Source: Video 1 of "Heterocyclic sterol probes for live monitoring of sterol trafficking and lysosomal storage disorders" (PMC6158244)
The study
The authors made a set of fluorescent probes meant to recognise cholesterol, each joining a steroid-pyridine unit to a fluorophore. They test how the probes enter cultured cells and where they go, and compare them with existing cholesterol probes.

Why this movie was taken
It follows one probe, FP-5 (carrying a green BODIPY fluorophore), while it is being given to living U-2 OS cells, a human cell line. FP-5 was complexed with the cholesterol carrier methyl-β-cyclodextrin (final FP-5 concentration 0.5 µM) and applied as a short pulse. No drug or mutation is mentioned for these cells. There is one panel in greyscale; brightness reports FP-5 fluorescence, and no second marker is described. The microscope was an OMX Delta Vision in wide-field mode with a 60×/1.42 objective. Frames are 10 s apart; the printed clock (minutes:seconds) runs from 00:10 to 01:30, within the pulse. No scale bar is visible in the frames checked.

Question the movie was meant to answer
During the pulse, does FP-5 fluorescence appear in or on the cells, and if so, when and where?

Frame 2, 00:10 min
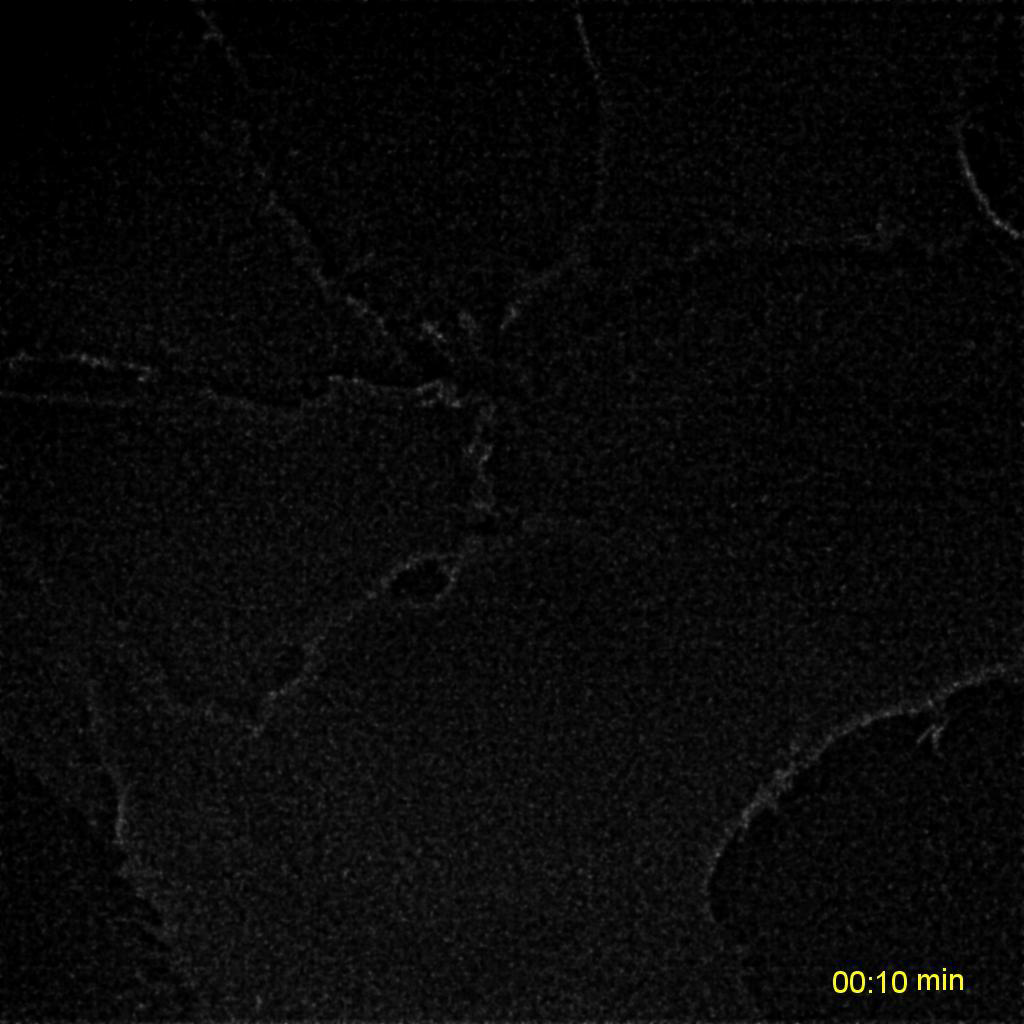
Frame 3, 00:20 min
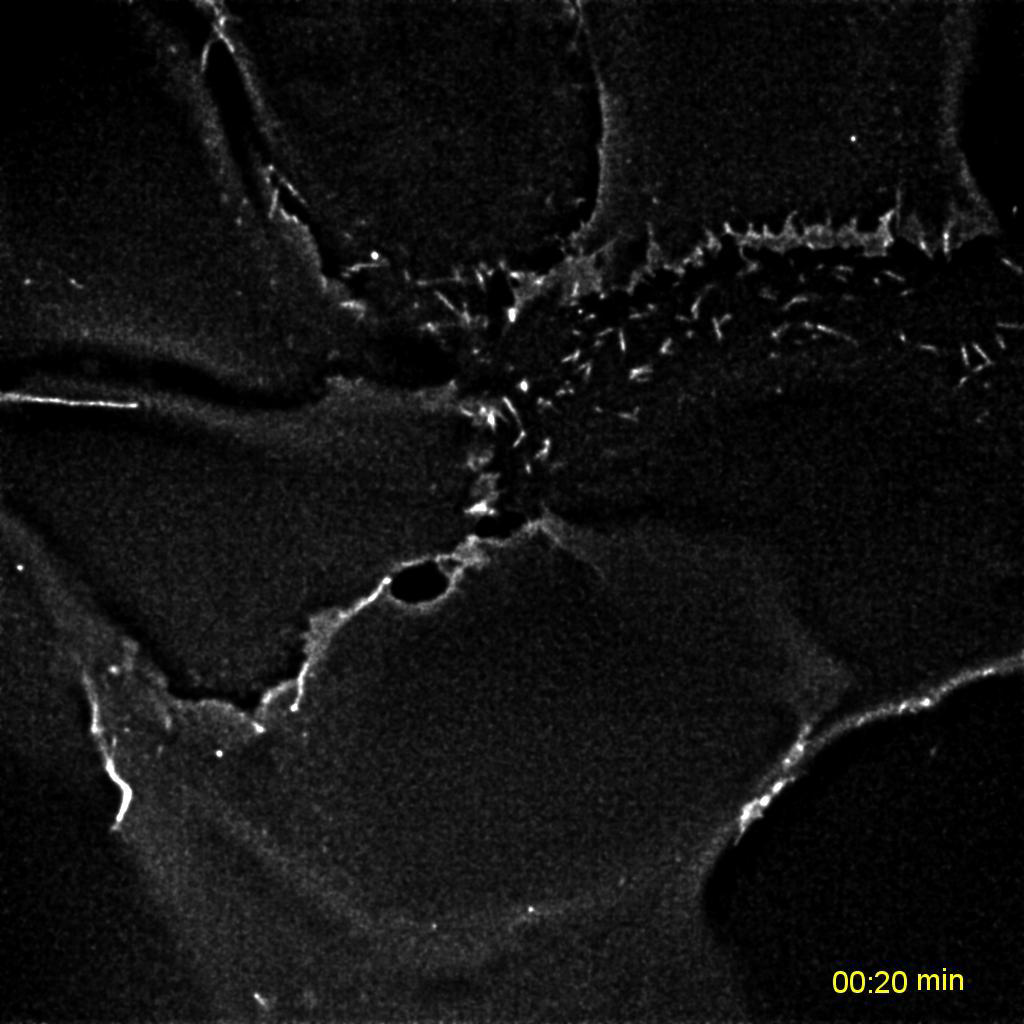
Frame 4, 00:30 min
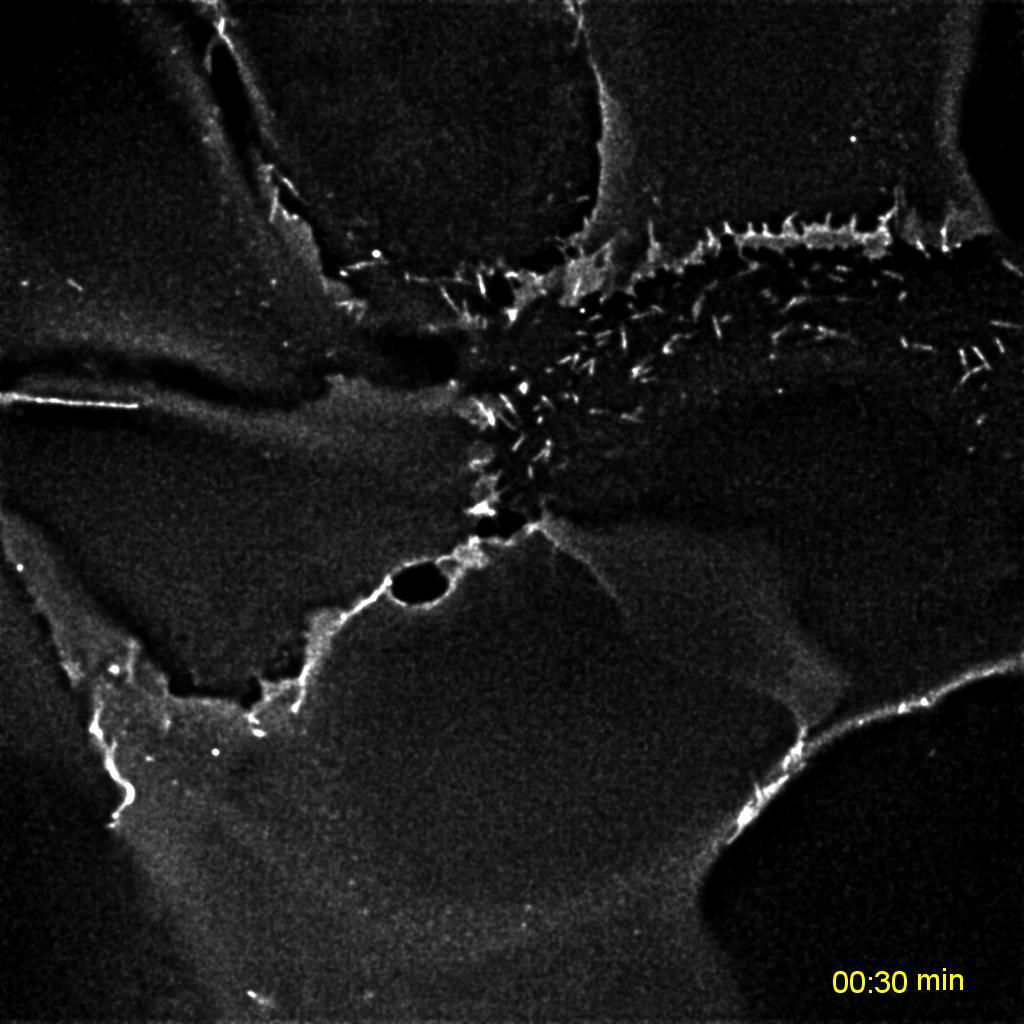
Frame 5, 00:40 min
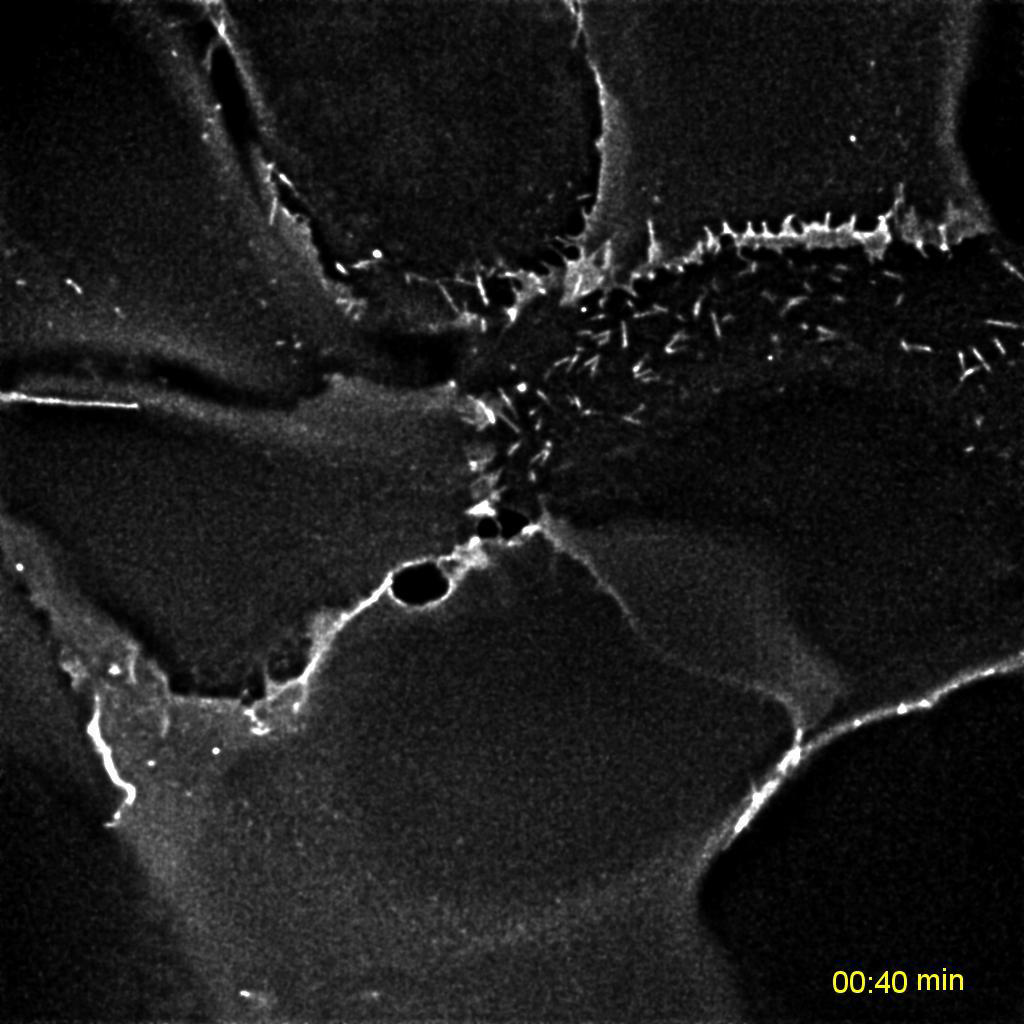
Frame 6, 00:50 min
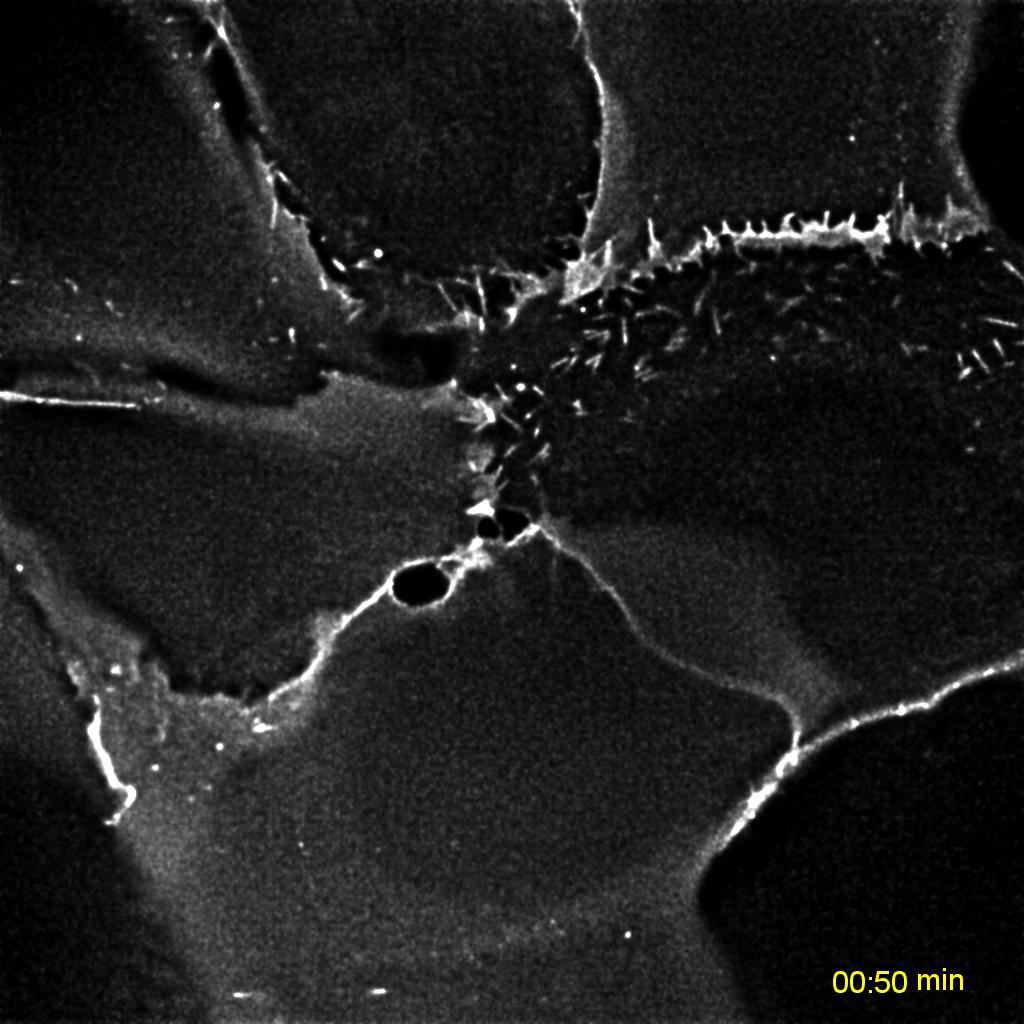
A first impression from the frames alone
One cell-cell contact labels late and seems to fill from the junction outward. Seen: at 20 s the other borders are sharp, but this contact is barely traced. At 30 s it can be followed part of the way from the junction, at 40 s along its whole length, and by 50-60 s it is a crisp bright line. Inference: a tightly apposed or overlapped contact may be shielded from cyclodextrin and receive FP-5 only by lateral diffusion or slow entry into the cleft. The delay would then report how accessible the contact is. A focal drop toward the dish could also reveal a low contact late, and the direction of filling rests on only two or three frames.

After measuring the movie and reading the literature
One cell border lights up late, ends first
In one movie of human cells given a fluorescent sterol, one of four measured cell-to-cell borders became visible about 20 seconds later than nearby free edges, from its two ends towards the middle, but the focus was also drifting, so it is not settled whether the probe really arrived late.

FP-5, a fluorescent sterol, is handed to living U-2 OS cells by cyclodextrin. Within 20 s the free edges are bright, but the border between the lower and right-hand cells is nearly absent. This holds in the pixels for one of four measured contacts in one movie: 14 of 17 windows along it reach half height at 40 s or later (median 46 s), against 0 of 12 and 1 of 6 on two free margins (medians 23 and 25 s). Two other contacts have short late stretches, 4 of 11 and 3-4 of 16 windows. The middle of the target is at the level of off-line controls at 20 s. It brightens first near the three-cell junction, and a second, later front runs inward from the free margin, which the first reader did not describe.

The cause is not settled. A z-stack or preloaded membrane dye would decide and is not available. One reading is that closely apposed membranes shield each other, so probe enters from the open ends. In its favour, the light of 16 small rods, used as a focus gauge, is flat relative to free-edge label from 20 to 40 s, while line area more than triples in the junction third and rises from nothing near the margin. The light missing from one middle segment at 40 s is more than simple blur removes.

The other reading is that a descending focal plane reveals a low, sloping contact. Rod light falls to about a third between 40 and 80 s, just as the middle appears, and a second rod gauge already declines by about a fifth from 20 to 40 s. Rods dim with little widening, so line sharpness proves little. The contact and free edge slide sideways by 2-4 px, and another shifting border is also late. In Movie 2, apparently the same field at 5 min, this contact is a broken row of threads.

End-fed diffusion fits no better than a single shared late curve and needs about 6 µm²/s, above published sterol values of 1.3 and 2.4; the route is therefore untested, and membrane diffusion alone looks too slow.

The paper does not mention the delay, and its earliest pulse still seen is at 5 min. Restricted dye access at cell junctions is known in gut epithelium. I put a real delay at 45% and focus alone at 45%. What is shown is late visibility of one contact.

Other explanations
1. Focal drift over a low or sloping contact, no real delay: about 45%, level with the best reading. For: rods fade and borders shift; the shifting left-lower border is late too; in Movie 2, apparently the same field, this contact is a broken row of threads, so its visibility depends on plane or remodelling. Against: the rod-light gauge is flat at 20-40 s while both ends advance; line area is missing beyond what simple blur gives.

2. Physical change of the contact after cyclodextrin (closing, straightening): about 7%. For: sideways shift. Against: the line stays within a few pixels of the later trace where it is visible.

3. Display scaling, saturation or noise: under 3%. For: frames 9-10 have a clipped background. Against: comparisons in frames 3-6 are within-frame and off-line controls are low.

If the delay is real, entry into the cleft and lateral diffusion in the membrane are not separated here.

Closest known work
Nearest, PMC12963463 (opened): FM1-43FX applied to gut lumen stains apical but not basolateral enterocyte membrane, attributed to junctions. Same: cell contacts limit access of a membrane dye. Differs: epithelium with tight junctions, 0°C, endpoint, a block. What would be left as new: a delay of about 20 s, with two-ended filling, for a cyclodextrin-carried sterol at a contact between U-2 OS cells, n = 1 contact.
PMC3532368 (opened): BODIPY-cholesterol about 1.3 µm²/s at the cell rim; loaded by cyclodextrin but measured after a chase.
PMC6709632 (opened): TopFluor-cholesterol 2.4 µm²/s in CHO cells; diffusion scale only.
PMC9012876 (opened): Sterolight uptake in U-2 OS; no delayed contact in the passages read.

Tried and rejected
Noise: rejected, off-line controls stay low. Whole-frame lateral drift: rejected, though local shifts exist. Junction-only filling: rejected, the margin end also fills. End-fed diffusion as proof: rejected, a shared late curve fits as well. Constant width as proof against defocus: rejected, rods dim with little widening. General claim about cell contacts: rejected, 1 of 4 is late along most of its length. The first fixed-centre half-time map missed the margin front because the line was displaced; replaced by a tracked ridge; widening the search from 7 to 14 px did not change the target result.

